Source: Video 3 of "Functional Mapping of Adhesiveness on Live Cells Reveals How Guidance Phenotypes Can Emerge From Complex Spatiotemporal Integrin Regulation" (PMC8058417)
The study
The authors use human primary effector T lymphocytes, activated in vitro via CD3/CD28, and measure how the integrins LFA-1 and VLA-4 control adhesion at different places on the cell, using ligand-coated beads pulled by flow, and antibody staining.

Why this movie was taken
It is a test of live staining with M24, an antibody that recognises LFA-1 in its high-affinity state. Cells are on a substrate coated with ICAM-1, the ligand of LFA-1. M24 is present at 10 µg/mL until about 8 min by the caption, then absent; the printed label reads "M24 live staining" early and "M24 live rinsing" late. Left panel: transmission (bright field). Right panel: M24 fluorescence, labelled TIRF, so signal comes from near the substrate. The printed clock runs from 00:00:00 to 00:22:10 (read as h:min:s), about 6 s per frame on average if evenly spaced. Scale bar 10 µm.

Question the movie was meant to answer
What do cell shape, cell movement and the M24 signal look like while the antibody is present and after it is rinsed away?

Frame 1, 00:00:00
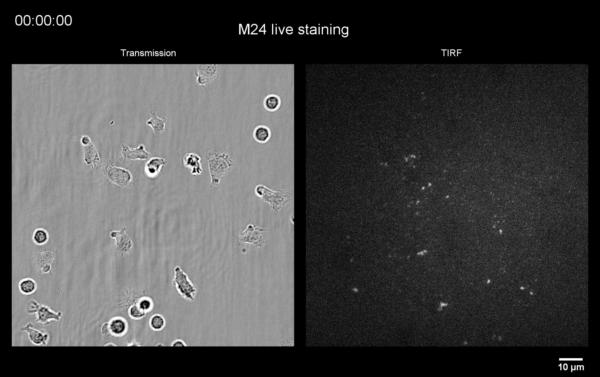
These are primary effector T cells on ICAM-1, the ligand that LFA-1 grips when T cells crawl over endothelium or other cells. LFA-1 is known to switch from a bent, low-affinity form to an extended, open form that binds ICAM-1 strongly; talin and kindlin drive the switch from inside, and actin flow loads the bond. A crawling T cell must make these bonds beneath its front and release them toward its rear, the uropod, which is normally lifted off the substrate [PMC2994845]. M24 reports the open form, but it may also hold LFA-1 open and hinder release, so the stain may alter the adhesion it measures. Rinsing will test whether label and behaviour reverse.

At this moment the population is mixed. Many cells have engaged the substrate and flattened into thin, grainy sheets, several polarised with a compact knob at one end, probably the uropod. Others remain round and refractile, so they are barely spread. M24 marks only sparse puncta over a diffuse haze, with no cell-wide footprints. The haze could be free antibody or plain background, which one frame cannot tell apart. Some puncta lie near spread cells, but others have no obvious cell above them and could be shed membrane or antibody aggregates. Little open LFA-1 is labelled so far, because antibody has not yet reached the cells or has only begun to bind. One frame cannot show which cells are migrating.

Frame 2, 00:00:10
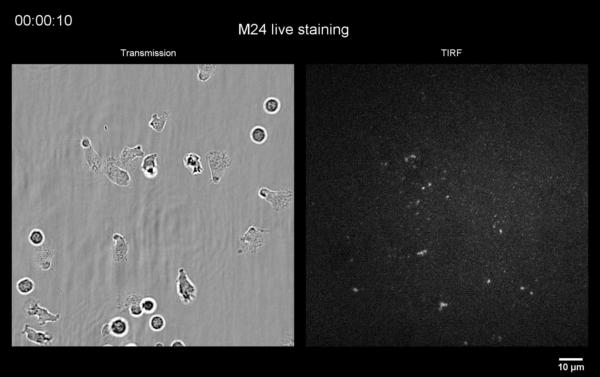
The spread T cells are crawling, so LFA-1 is both gripping and letting go of ICAM-1. Over 10 s several polarised cells shift by about 1 to 2 µm, sheet first and knob behind, which supports reading the knob as the uropod. The cell nearest the right border pushes its sheet outward while its knob follows. Another narrows from a broad to an elongated shape, probably as actin-driven protrusion and rear contraction remodel it. Some round cells also shift slightly, in different directions, which suggests loose anchorage rather than a common drift.

Nothing shows that M24 has reached the cells yet. The haze drops by about an eighth in these 10 s, as dye stuck to the glass would do while bleaching, whereas arriving antibody should raise it. M24 puncta stay essentially fixed and do not brighten clearly, even where nearby cells move. Those beyond any cell are therefore probably substrate-bound debris, aggregates or membrane left behind, although stationary adhesions remain possible beneath cells. This crawling is best read as the starting behaviour, not as tolerance of the antibody.

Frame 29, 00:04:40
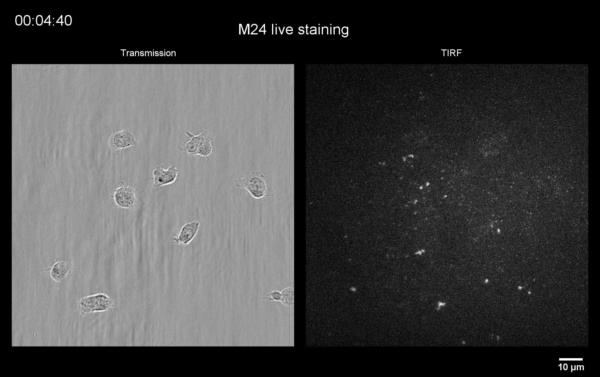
The attached T cells are only now meeting M24, and the first open LFA-1 becomes visible beneath them. The haze over bare ICAM-1 stayed level until about 04:20 and has since begun to rise, as it would when antibody enters the medium. In the same 20 s faint, grainy M24 patches appear under a flattened upper cell and, less clearly, under its neighbour and the rightmost fully visible cell. The fixed puncta outlast the cells' departure, supporting substrate debris.

Until then the cells served as a nearly antibody-free control. Fluid flow first swept away most round, weakly anchored cells, with some caught as moving smears within the first 100 s. The survivors kept crawling, one covering roughly 15 µm in 50 s, though several moved only 2 to 5 µm in the last 40 s. Many lost the broad sheet and distinct uropod for a rounder body with short spikes, possibly retraction fibres. Such compact shapes were already present by 02:00, well before the haze rose, so M24 is unlikely to be their cause. Flow or ordinary pausing could explain them.

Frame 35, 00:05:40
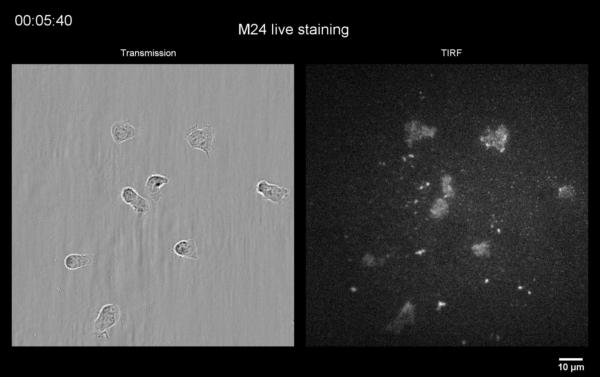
The attached T cells now display open LFA-1 across their ICAM-1 contacts: over this minute M24 patches rise steadily beneath all eight cells still in view. The haze between cells rises in parallel, by about a fifth since 04:10, and levels off by 05:30, so free M24 has reached the field and is binding. A rise shared by every cell fits antibody accumulating on LFA-1 that was already open. M24 could also be trapping more LFA-1 open, and the signal cannot separate the two. The upper pair brighten first and most, the lower cells later and more faintly; weaker illumination toward the margin accounts for part of this in the left and bottom cells.

In the elongated central cell, M24 lies mainly beneath the thin sheet rather than the knob, as expected if the sheet makes the bonds and the knob is raised beyond TIRF reach.

Crawling continues under label. Several cells regain a sheet-and-knob shape, and four travel roughly 6 to 9 µm. The brightest two, however, stay broad and shift only about 3 µm, so heavy labelling may hinder release, or these cells may simply adhere more.

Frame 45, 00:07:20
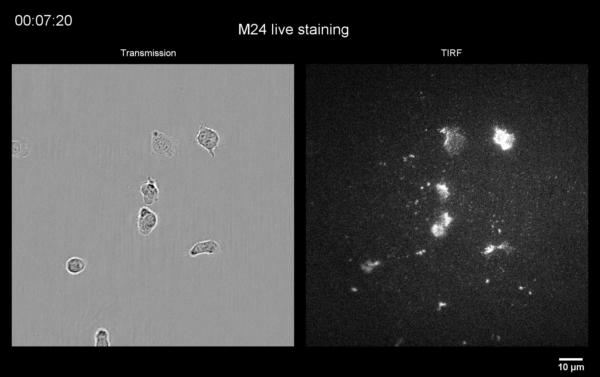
The T cells now concentrate M24-labelled open LFA-1 into smaller, brighter contacts, often toward the rear, while several still crawl. The fixed puncta do not brighten and the haze is level, so the rise belongs to the cells: probably continued antibody binding, plus packing of labelled LFA-1 as footprints shrink.

The upper left cell shows this best. It narrows and stretches toward its neighbour, then spreads a fresh sheet, covering about 17 µm. M24 stays dim under that sheet but forms a bright strip near the trailing knob. The lower right cell rounds, then extends a faintly labelled protrusion from a bright rear. In other T cells high-affinity LFA-1 is reported at the mid-body and low-affinity LFA-1 at the trailing edge [PMC4136924]. A rear rich in open LFA-1 would therefore be unusual, and M24 may be keeping bonds open that would otherwise close. LFA-1 in new contacts may be less active or not yet bound by antibody.

So the rear is not always beyond TIRF reach, as I had suggested. The brightest cell stays nearly in place with a spiky tail, consistent with hindered release, but the weakly labelled left cell also stalls and rounds up. One cell crawls out of view and another reaches the border, so arrest is not general.

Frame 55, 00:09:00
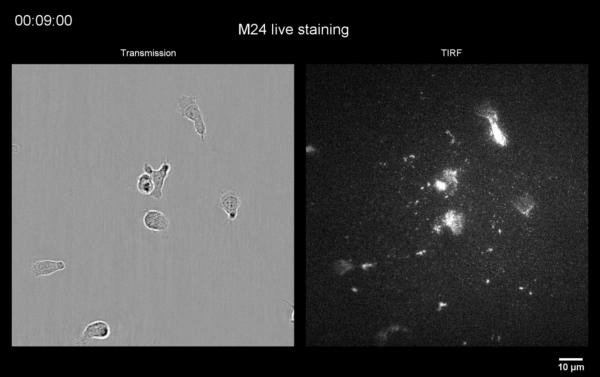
The T cells now crawl by shedding labelled contacts: M24-marked LFA-1 stays at the rear or on the substrate while dimmer sheets advance. The upper left cell trails a streak of puncta as it moves down to meet its neighbour. The left and lower right cells also abandon bright patches just behind them. The rear bonds probably outlast the membrane holding them, so retraction tears off fibres or integrin-bearing fragments. T cells whose LFA-1 adhesions cannot be dismantled, because calpain is blocked, leave similar trails of high-affinity LFA-1 and grow thin rear extensions [PMC2994845]. Some fixed puncta may thus be cell-made, as the first notes allowed. The upper left and lower right deposits then fade, through antibody loss, detachment or bleaching.

The brightest cell, which I thought was held back, stretches and moves about 12 µm with a bright rear and faint new front, and the left cell restarts, so those stalls were temporary. Smears drifting past at 08:10 and 08:30 hint at flow, but the haze stays level, so free M24 is still there and rinsing has not begun here. The new fronts are therefore dim despite available antibody, which points to less open LFA-1, too little time to bind, or poor access to a tight contact.

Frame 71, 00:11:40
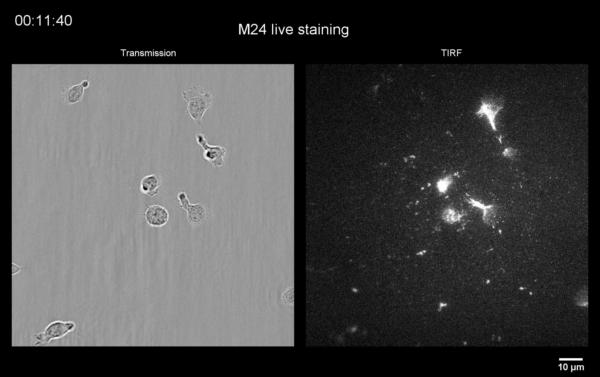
The T cells keep crawling with M24-labelled LFA-1, and the trailing adhesions can give way. The brightest cell stretches into a rod, then withdraws its rear about 5 µm, leaving a fixed speck on the ICAM-1. Its label ends mostly beneath the body, so some labelled LFA-1 is probably carried along rather than left behind.

The right-hand cell travels roughly 20 µm in 80 s to that cell's tail, then turns, its knob ending on the opposite side; contact may have repolarised it, but spontaneous turning could too. One of the touching middle pair departs, first with a dim, diffuse footprint, then with a bright branched strip near its rear knob, supporting rearward packing of label. The lower central cell stays round and put while its patch dims, perhaps from lost contact, antibody release or bleaching. A newcomer crawls in nearly unlabelled, but it lies near the margin, where illumination is only about a third of that at the centre, so it need not differ in open LFA-1. The haze has not fallen, so free M24 is still available and the persistence of label says nothing yet about how slowly it comes off.

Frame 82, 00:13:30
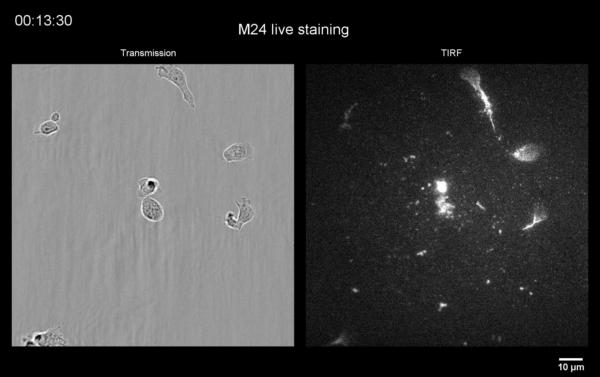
The T cells appear to be cycling labelled LFA-1 through successive rear adhesions, with each cell dealing with its bonds differently. The cell that left the middle pair sheds its rear M24 strip, crawls about 19 µm on a dim footprint, then forms a new forked strip beside its knob. The abandoned strip stays fixed and loses about half its signal within 90 s. Packing of already labelled LFA-1 by rearward flow could rebuild the strip, but the level haze shows that free M24 is still in the medium, so fresh binding could contribute as much.

The brightest cell fails to release: its front advances about 12 µm while its rear tip stays pinned, drawing out an M24-rich thread beyond the body seen in transmission, probably a retraction fibre. It still advances.

The right-hand cell spreads a fan labelled throughout and brightest at its rear, so new contacts are not always dim. The lower central cell's patch, which I described as dimming, compacts and brightens as the cell shifts against its neighbour.

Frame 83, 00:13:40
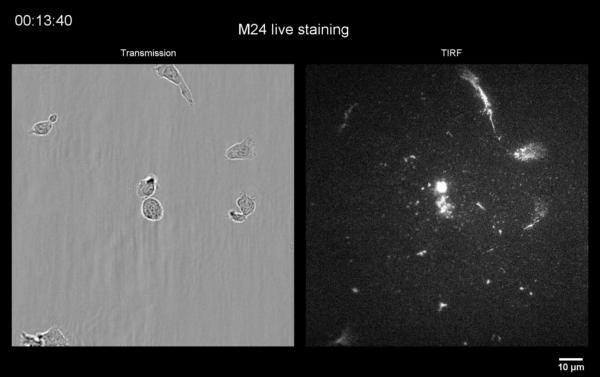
The cell that left the middle pair is now letting go of its new rear adhesion. Its forked M24 strip loses most of one branch and dims within 10 s, while the knob pulls about 2 µm toward a rounding body. The strip's outer tip stays fixed, so part of the bond still holds. The strip it abandoned earlier keeps its brightness, arguing against bleaching and favouring release, dispersal of the labelled LFA-1, or membrane lifting beyond TIRF reach.

The brightest cell still releases only partly: its visible tail draws in about 2 µm, yet the M24-rich thread remains pinned at the same spot, supporting a retraction fibre.

The right-hand cell advances its fan about 2 µm over a nearly fixed bright rear, and its label turns grainier, perhaps as LFA-1 clusters or the membrane loses close contact in places. The touching pair's patches barely change although the upper cell shifts, so those contacts probably hold.

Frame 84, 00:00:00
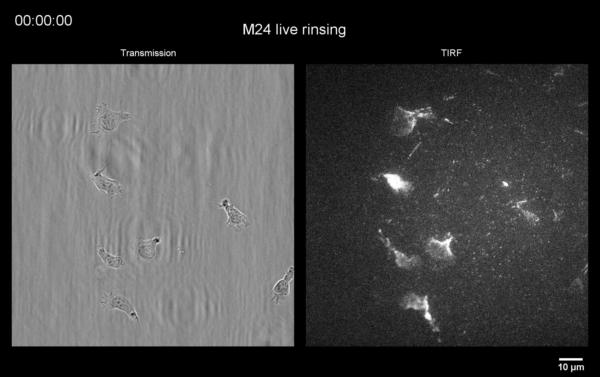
The T cells here are polarised and keep M24-labelled, open LFA-1 packed mainly at their rears, but they belong to a new sequence. The clock restarts, the label now reads rinsing, and no cell or deposit matches the previous field, so neither shape nor brightness can be compared as change over time.

Three cells carry bright branched or linear ridges beside the dark rear knob, with a dimmer sheet ahead. The bottom cell and its smaller upper neighbour trail M24 beyond their visible bodies, probably as retraction fibres. Linear streaks on bare ICAM-1 resemble the abandoned strips seen earlier. The rightmost cell is almost unlabelled, perhaps because it has little open LFA-1 or little of its contact is in view. The caption says rinsing, yet the haze is at least as strong as at the end of staining, so free M24 has not visibly left; part of that haze may be unbleached dye on fresh glass. The moment when the haze falls, rather than the caption, will date the true removal of antibody.

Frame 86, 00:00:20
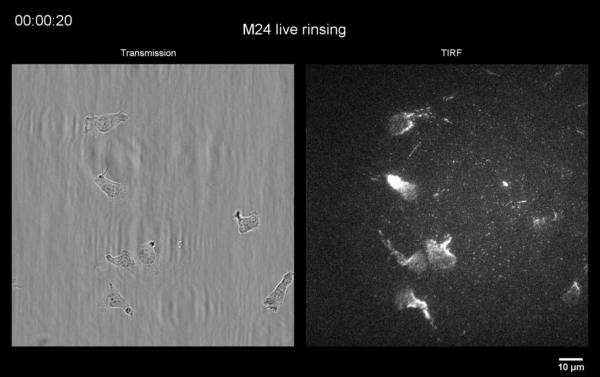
The T cells crawl freely in the rinsing sequence while M24-labelled LFA-1 still grips at their rears, so losing the label is not a precondition for movement. The cell right of centre is fastest: over 20 s it advances about 6 µm, drawing its knob along and leaving a linear M24 streak fixed on the ICAM-1, which directly supports streaks being abandoned rear adhesions. The lower left cell advances roughly 4 µm toward its neighbour while its rear thread stays pinned at the far end, as a retraction fibre would. In the upper cell, M24 forms a curved ridge behind the advancing sheet, leaving puncta behind.

The rightmost cell, which I called almost unlabelled, now shows a footprint with a brighter rear strip as its front advances. It may have brought labelled LFA-1 into TIRF range or bound M24 afresh. The rear labels do not dim. The haze falls by about 15%, but it fell just as sharply when imaging of the first field began, before any cell was labelled, so dye bleaching on the glass explains it better than rinsing.

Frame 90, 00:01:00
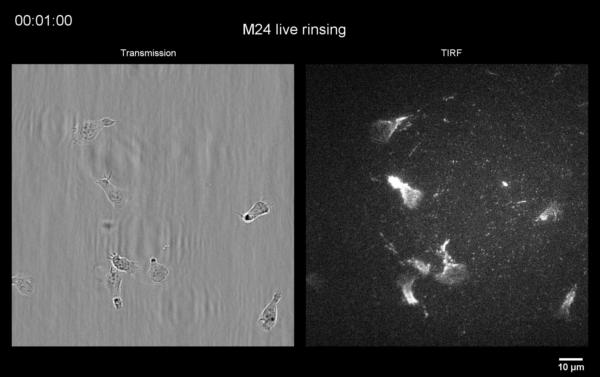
The T cells are breaking their rear bonds at different stages as they crawl, and M24 stays on their open LFA-1. The haze declines only slowly, so the rinse has probably not yet removed the free antibody. The right-hand cell of the central pair shows most: its knob advances steadily by about 7 µm, and its M24 fork collapses into a branched trail fixed behind the visible body. Its neighbour's pinned thread breaks into fading puncta. Because older streaks on bare ICAM-1 stay bright, local rupture or membrane lifting explains this better than bleaching or general antibody loss.

The bottom cell swings its knob inward, leaves a thread remnant, and reaches a front toward the cell above. The brightest cell instead keeps its rear fixed while its front moves only 2 to 3 µm and a waist forms, as if contraction cannot yet release it.

The two right-hand cells gain brighter footprints, and the brightest cell's label also grows. Labelled LFA-1 brought into contact and packed together could do this, but so could continued M24 binding. A newcomer crawls in almost unlabelled at the margin, where illumination is less than half that at the centre.

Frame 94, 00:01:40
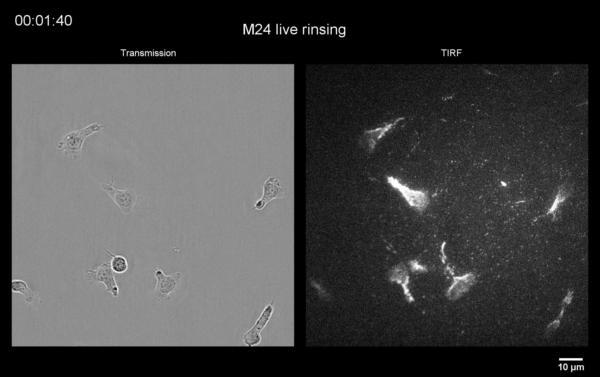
The T cells are rebuilding bright rear adhesions, and the speed of the change favours packing of labelled LFA-1. The right-hand cell of the central pair first crawls off its old trail on a diffuse footprint; then, within about 20 s, M24 sharpens into a branched ridge beside its knob, which has moved about 6 µm. The rightmost cell in mid-field likewise gathers label into a strip at its rear as it travels about 7 µm, trailing puncta. Rearward flow and contraction probably pack the integrins. Fresh binding cannot be set aside, because the haze is still raised and free M24 is therefore still present.

The small cell of the touching pair instead rounds up over a shrinking M24 patch, as if its sheet has lost support while a few bonds still hold. Its lower neighbour draws its knob in about 4 µm, its rear strip thinning.

The brightest cell pulls its waist into a taper, yet its rear stays pinned. Old streaks persist. This cannot be read as slow release of M24 while antibody remains to replace what comes off.

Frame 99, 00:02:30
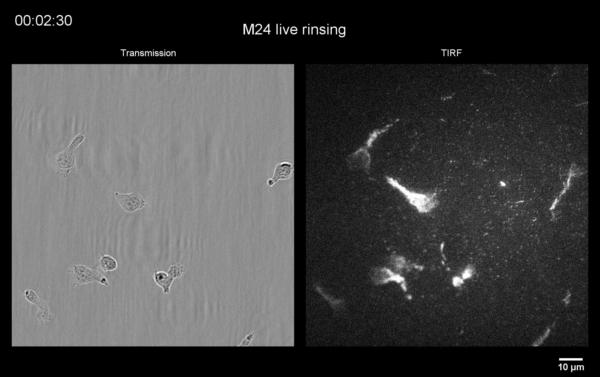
The T cells keep turning and pulling forward while much of their M24-labelled LFA-1 stays in rear threads, so cell bodies can come free before these bonds do. In the brightest cell, the visible tail snaps in by about 6 µm between 02:10 and 02:20, but its M24 thread stays pinned. My earlier "rear stays pinned" therefore now holds only for this thin remnant, probably a retraction fibre. The upper left cell and the rightmost cell likewise draw their tails in by about 9 µm, leaving long labelled lines behind them.

The right-hand cell of the central pair instead collapses its sheet, rounds up and extends a small protrusion in a new direction. Its M24 packs into two bright patches, one under the body and one under that protrusion, so bright label is not only a rear feature. Its total signal near the substrate falls by about a quarter from 01:50, so some membrane probably lifts away as well.

The small round cell shifts about 5 µm and regains a diffuse footprint, so its rounding was not detachment. Old deposits largely persist and the haze has eased only slightly, so free M24 is probably still present.

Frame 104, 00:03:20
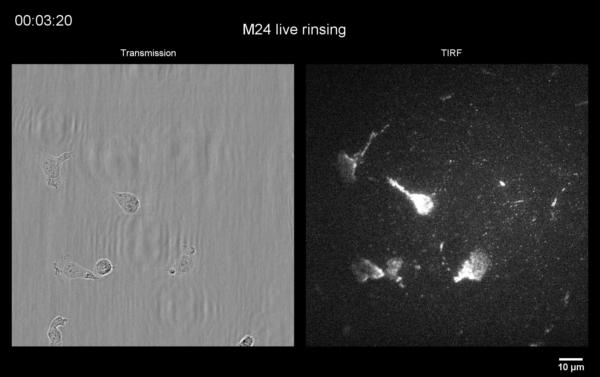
The T cells are spreading new, heavily labelled contacts while old rear threads break up. The right-hand cell of the central pair reopens its rounded body into a fan over about 30 s, its knob staying at the rear. Its two compact M24 patches become a grainy footprint under the whole sheet, brightest at the rear, so packing seems reversible. Yet its total signal near the substrate nearly doubles, which spreading the same label over a wider area would not do. Labelled membrane coming back into contact probably adds to it, and so may fresh M24 binding, since the haze stayed raised until 03:10.

The left cell of that pair advances its sheet and draws its knob in about 5 µm, leaving its rear strip as fading puncta. The rightmost cell pulls its tail out of view, and between 03:00 and 03:10 most of its long thread disappears, fitting rupture or peeling. Bare deposits nearby persist, so general antibody loss explains this poorly. The brightest cell stalls, rounding its front on a pinned thread. From 02:50 a few loose cells drift past, indicating flow, and by 03:20 the haze begins to dip: this may be the rinse arriving. Attached cells still crawl in different directions.

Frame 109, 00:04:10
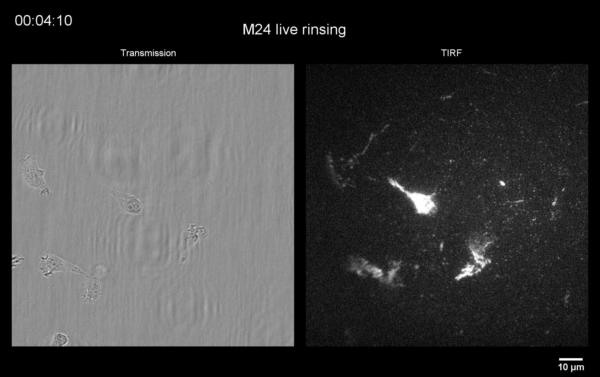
Free M24 now leaves the T cells' surroundings: the haze drops steeply between 03:30 and 04:10, marking the effective rinse. What happens to their label from here is no longer renewed from the medium. The right-hand cell of the central pair turns its spreading contact back into a rear adhesion, completing a spread-and-pack cycle. As its body moves about 11 µm and its knob about 6 µm, the grainy footprint condenses within about 20 s into branched ridges behind a dim new front. Its total signal holds steady until 04:00 while the pattern changes, which supports repacking of LFA-1 already labelled. The ridges' far tip stays fixed beyond the visible rear, so stretching of pinned membrane probably contributes.

The upper left cell pulls its tail in and crawls about 8 µm, keeping only a faint M24 arc along its trailing side while the old thread persists. The small round cell opens a sheet beside its neighbour that is barely labelled, although its old patch persists, as expected if new contacts form while the antibody is going. That neighbour advances roughly 8 µm, stretching its tail over its former strip, which dims.

The brightest cell only wriggles on its pinned thread. The bottom cell rounds up with almost no visible label, but it lies in the dimly lit margin.

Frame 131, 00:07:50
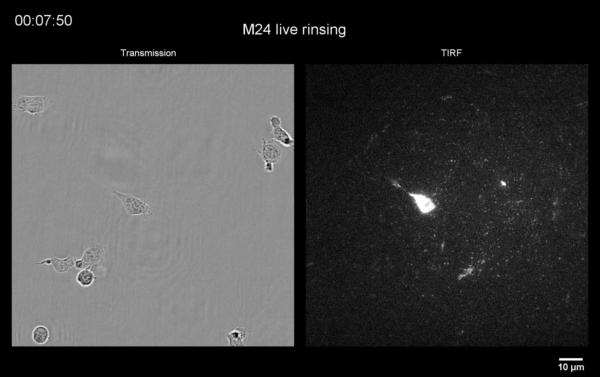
The T cells are now crawling largely without detectable M24, having left much of their labelled LFA-1 behind. With the haze at its floor, lost label is no longer replaced, and more than half of the M24 signal in the field goes within these four minutes. The right-hand cell of the central pair leaves its branched ridges fixed on the ICAM-1 within about 70 s, then travels nearly 50 µm to meet a newcomer, keeping a sheet and rear knob. It has no footprint even while crossing brightly lit ground, so its new contacts probably use unlabelled LFA-1, unseen now that free antibody is gone.

The touching pair loses its M24 patches as its cells contract and round up, perhaps through lifting or release, then a third, unlabelled cell joins them. Abandoned trails and threads fade too; the ridges keep less than a third of their signal with no cell above them. M24 dissociation and loss of membrane remnants could both do this. Bleaching alone is unlikely, because the rim of a stable bright speck hardly dims.

The brightest cell stays put, drawing its visible tail out again along the pinned thread, which thins while the body stays intensely labelled. This fits M24-stabilised adhesion, but its own adhesiveness could explain it equally well.

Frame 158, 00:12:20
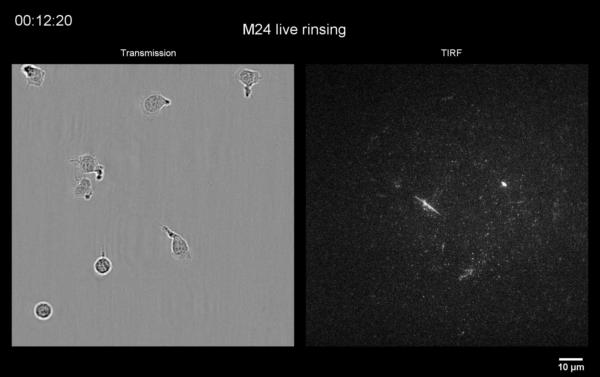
The brightest cell finally frees itself from its M24-labelled LFA-1, so its anchorage was delayed release rather than arrest; whether the antibody caused the delay is not shown. From 08:30 to 10:50 its front advances and its body draws out into a long rod, while the M24 patch stays fixed beneath what becomes the tail and narrows with it. By 11:30 the tail tip lies over a thin strip; by 12:20 the tail has pulled about 14 µm away, leaving a line roughly 12 µm long on bare ICAM-1. The body, now about 25 µm from its start, has no visible M24 footprint although it lies in a well-lit part of the field, so its new contacts probably use unlabelled LFA-1. The patch loses about three quarters of its signal since 07:50, while the rim of a nearby bright speck loses only about a fifth. Bleaching alone is therefore unlikely; peeling as the tail contracts is probably the main cause, and antibody release or internalisation could contribute.

The right-hand pair separates, and two lower-left cells crawl roughly 40 µm past the brightest cell's tail, all without detectable label. Their third partner stays round, so lacking M24 does not guarantee migration.

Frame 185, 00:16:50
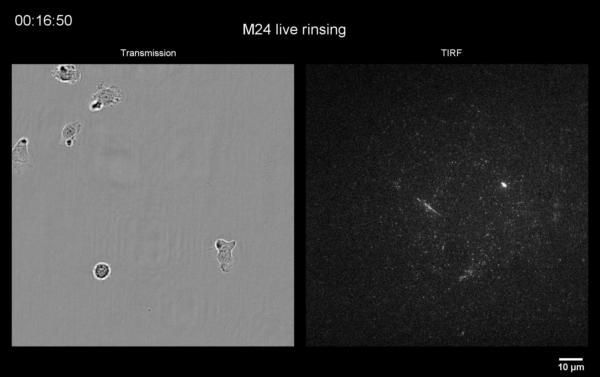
The T cells now crawl at speed with no detectable M24-labelled LFA-1 beneath them, so losing the label does not cost them productive adhesion; they probably use unlabelled LFA-1. The formerly brightest cell gives the firmest evidence, because it crosses well-lit ground without a footprint, whereas the others move in the dim margin, where a faint one could be missed. The upper cell travels roughly 50 µm in 3 min, its sheet leading and its uropod trailing. It brushes the upper of the two touching cells without stopping; that pair then separates, crawling about 25 to 30 µm upward.

The formerly brightest cell covers only about 20 µm, swings its front sideways and then downward, and trails one or two spiky retraction fibres until about 16:20. No M24 marks these fibres, so retraction fibres do not need visible label. They may reflect this cell's own adhesiveness or residual label below detection.

Its abandoned strip thins and dims with no cell over it, so continuing contraction cannot explain this; M24 release, membrane loss or bleaching could contribute. One round cell stays put while another disappears, suggesting weak anchorage.

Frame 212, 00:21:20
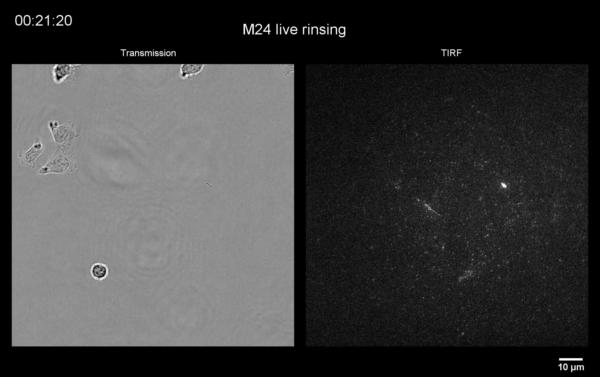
The T cells keep crawling and repolarising with no M24 footprint detectable, though several sit near the margins, where weaker illumination could hide a faint one. The formerly brightest cell still trails thin retraction fibres from its uropod at 17:00 to 17:20, then loses them. At 18:20 it pushes out opposing sheets around a central uropod. One sheet then wins, and the cell crawls about 20 µm in 90 s, leaving view by 21:20 without obvious fibres. I suggested its own adhesiveness as one reason for the fibres; that now looks less like a fixed trait, and a lingering M24 effect or a temporary state is possible.

A smaller upper-left cell likewise stretches between two ends before moving off, probably through competing actin fronts. A newcomer forks and draws its rear into a beaded neck, then spreads again. One cell crawls roughly 35 µm, with a round cell briefly against its uropod at 20:30; that cell is later gone, suggesting weak attachment.

The abandoned strip dims slowly while the bright speck persists, extending the trend of label loss. The lower round cell stays put.

